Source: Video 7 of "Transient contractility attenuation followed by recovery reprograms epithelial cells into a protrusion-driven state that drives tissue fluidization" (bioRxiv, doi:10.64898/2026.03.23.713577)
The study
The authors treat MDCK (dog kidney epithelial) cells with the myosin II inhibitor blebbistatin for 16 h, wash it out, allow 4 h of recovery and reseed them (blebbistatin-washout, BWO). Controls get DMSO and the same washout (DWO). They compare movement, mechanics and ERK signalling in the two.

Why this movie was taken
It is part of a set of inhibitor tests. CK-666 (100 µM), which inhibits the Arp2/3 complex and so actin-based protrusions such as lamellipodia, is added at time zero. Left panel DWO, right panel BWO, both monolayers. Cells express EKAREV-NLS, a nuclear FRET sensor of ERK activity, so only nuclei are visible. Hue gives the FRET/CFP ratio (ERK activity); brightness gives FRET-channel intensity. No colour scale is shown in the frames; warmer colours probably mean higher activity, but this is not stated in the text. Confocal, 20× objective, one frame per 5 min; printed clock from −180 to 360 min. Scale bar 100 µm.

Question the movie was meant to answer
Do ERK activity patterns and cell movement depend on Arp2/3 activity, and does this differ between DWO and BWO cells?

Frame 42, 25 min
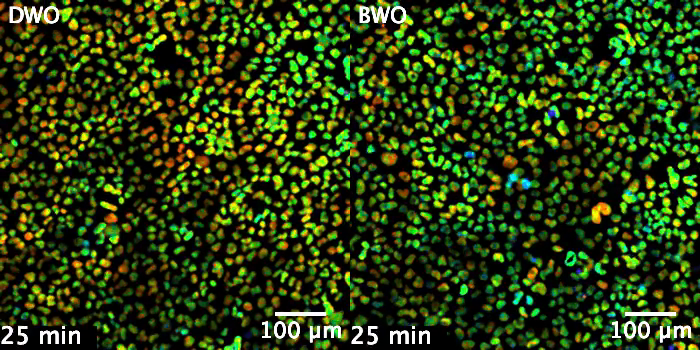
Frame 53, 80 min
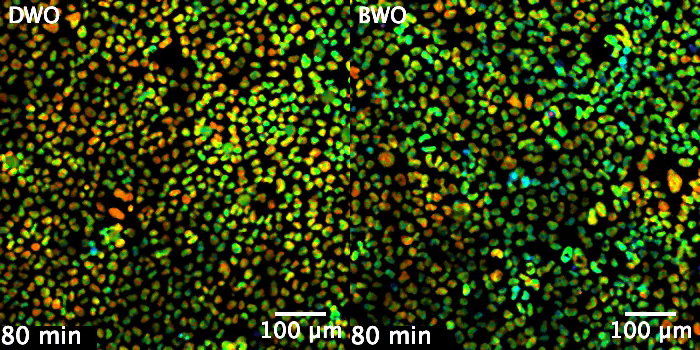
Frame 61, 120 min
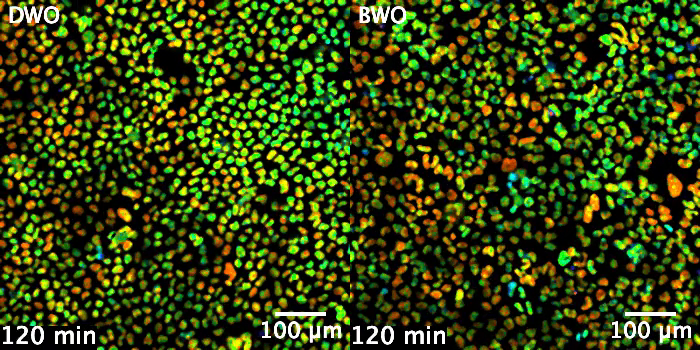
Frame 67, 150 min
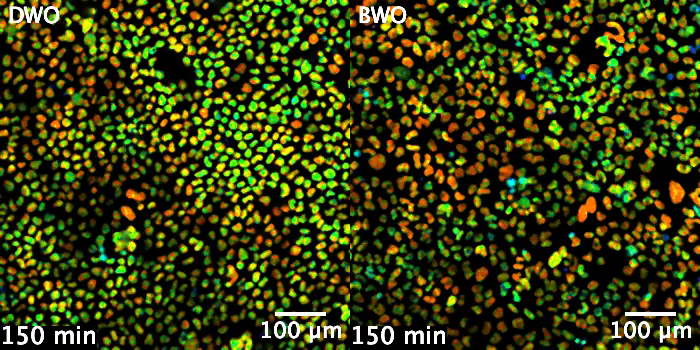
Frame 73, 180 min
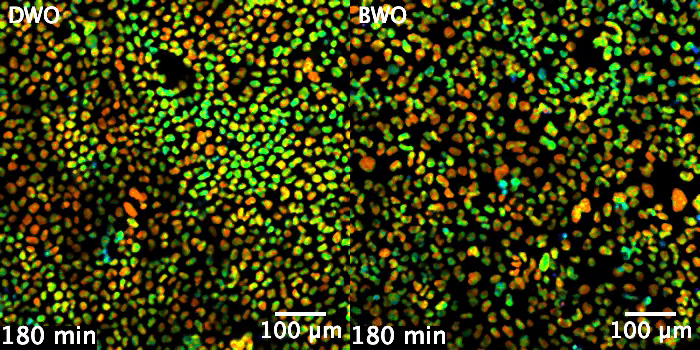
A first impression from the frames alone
In BWO, rightward ERK pulses begin before the opposing leftward flow. Seen, using the note measurements: pulses move rightward at about 3-4 µm/min from about 25-80 min, while cells move only 0.15-0.18 µm/min. Leftward collective flow appears only from about 95 min and peaks at about 0.5 µm/min at 155-200 min, after the broad ERK-high phase of 120-160 min. Known: MDCK cells migrate against ERK waves. Inference: the order fits ERK organising and then powering flow without lamellipodia, with a lag of tens of minutes. One event in one field cannot establish cause.

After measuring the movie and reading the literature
ERK recovers before flow, but waves lie elsewhere
In one field of treated kidney cells, ERK signalling recovered shortly before the left and middle of the sheet began flowing left, but the clearest rightward ERK waves ran through a part that hardly flowed left, so they are not shown to drive the flow.

The test that matters could not be run: ERK was not blocked during CK-666, there was no vehicle addition, and there is one treated BWO field. What follows is order and place, not cause.

MDCK sheets normally move against ERK waves. The first reader proposed this order in blebbistatin-washout cells under CK-666, with ERK organising and then powering flow.

The rightward pulses are real: upper right, 30-85 min, asymmetry 0.36 against a null SD of 0.09, at about 5 µm/min. The leftward flow is real but ramps from about 70 min and is confined: 24 of 25 blocks in the left and centre reach 0.25 µm/min, against 2 of 10 in the right columns and 3 of 9 in the wave area. Clear waves and counterflow largely occupy different places. That speaks against the waves as drivers.

A looser ERK-first order survives. ERK recovery and flow onset correlate across blocks (rho 0.76; 0.75 with position removed), and ERK leads speed in 26 of 35 blocks, with 5 tied and 4 reversed. Against a fixed lead, thresholds move the lag from -30 to +55 min, and the mean correlation is almost flat from 0 to 10 min. Expansion leads ERK level by 20 min, above its null, so ERK is probably not the first step.

The likeliest account is a restart of the known stretch, ERK and movement loop after drug addition. ERK spiked at 5 min and sank at 25-50 min. Speed fell and recovered in both panels, sooner in BWO. Columns were already diverging before the drug, and gaps widened later. The external pull is inferred.

No BWO panel in Videos 4, 5 or 6 shows strong directional waves, while the method recovers wave-against-flow in 16 of 16 and 13 of 15 strong overlapping DWO windows.

The paper calls the BWO pattern disrupted, plots the ERK trough and recovery without positions in Fig 5Q, and measures speed only at 10-12 h in Fig 5R. Coherent regional flow in undrugged BWO is in Fig 4. Counterflow and deformation leading ERK by 24 min are published in cochlea, and CK666 damping velocity waves in monolayers.

What is left is small: in 28 of 35 blocks the flow at 155-195 min is faster than at -60 to -15 min, then it fades. A vehicle addition and a MEK inhibitor at 50 min, in three fields, would tell whether that rebound needs ERK.

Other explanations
1. ERK waves organise and power the counterflow without lamellipodia (first reader). About 15%. For: ERK-first in 26 of 35 blocks by correlation; partial r 0.75; ERK recovery and flow onset both spread left to right over columns 0-4. Against: only 3 of 9 blocks in the clear wave area reached leftward flow; weak wave direction in the left half; BWO wave direction does not predict flow 40 or 80 min later (rho -0.15, -0.09); expansion precedes ERK.
2. Pull or gap opening drives the flow and ERK merely follows stretch. About 23%. For: expansion leads ERK level by 20 min; the paper's undrugged BWO lag is slightly speed-first (Fig S4B); columns diverge. Against: ERK tends to precede speed; at matched thresholds flow was first in only 1-3 of 25 blocks.
3. CK-666 action fades or cells adapt, raising ERK and speed together. About 10%. For: DWO speed also recovers. Against: BWO slows again to 0.18 µm/min. Untested: no vehicle control.
4. Stage drift or display scaling. About 2% for the main flow; possible for the weak flow before about 60 min.

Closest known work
Nearest: PMC7935486 (opened, passages), cochlear duct: flow opposes ERK waves, deformation precedes ERK by 24 min, curvature follows by 24 min. Same: counterflow and a deformation-first lag close to the 20 min here. Differs: tissue; no Arp2/3 inhibitor.
PMC7892579 (opened, passages): MDCK sheets move opposite to ERK waves; wound edge, no drug.
PMC9573968 (opened, passages): review of Aoki 2017 and Hino 2020: counter-migration, stretch before ERK, contraction after. Originals not opened.
PMC5990758 (opened, passages): 100 µM CK666 slows a migrating epithelial monolayer and damps velocity waves; no ERK reporter.
PMC8548211 (opened, passages): EGFR ligands carry ERK waves in MDCK; no Arp2/3 test in the passages read.
Left as new: only a transient rebound of ERK and then flow 2-4 h into CK-666, in one BWO field.

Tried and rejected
Peak-displacement correlation of raw maps was dominated by static cell-to-cell differences; replaced by increments. A single lag of 15 min was dropped as a headline because it depends on thresholds. My first draft said pre-drug BWO speed was 0.22 µm/min; that was an average over -150 to -15 min, and it had risen to 0.38 just before the drug, so the rebound is smaller than I first wrote. Removing the right columns as drift left matched-threshold lags at 20-35 min. ERK rate against leftward acceleration gave a 20 min ERK lead, but weakly (r 0.25, null 0.18). Scale-bar detection failed in Videos 5 and 6, so their speeds stay in pixels. No single-nucleus tracking: block averages underestimate cell speed.

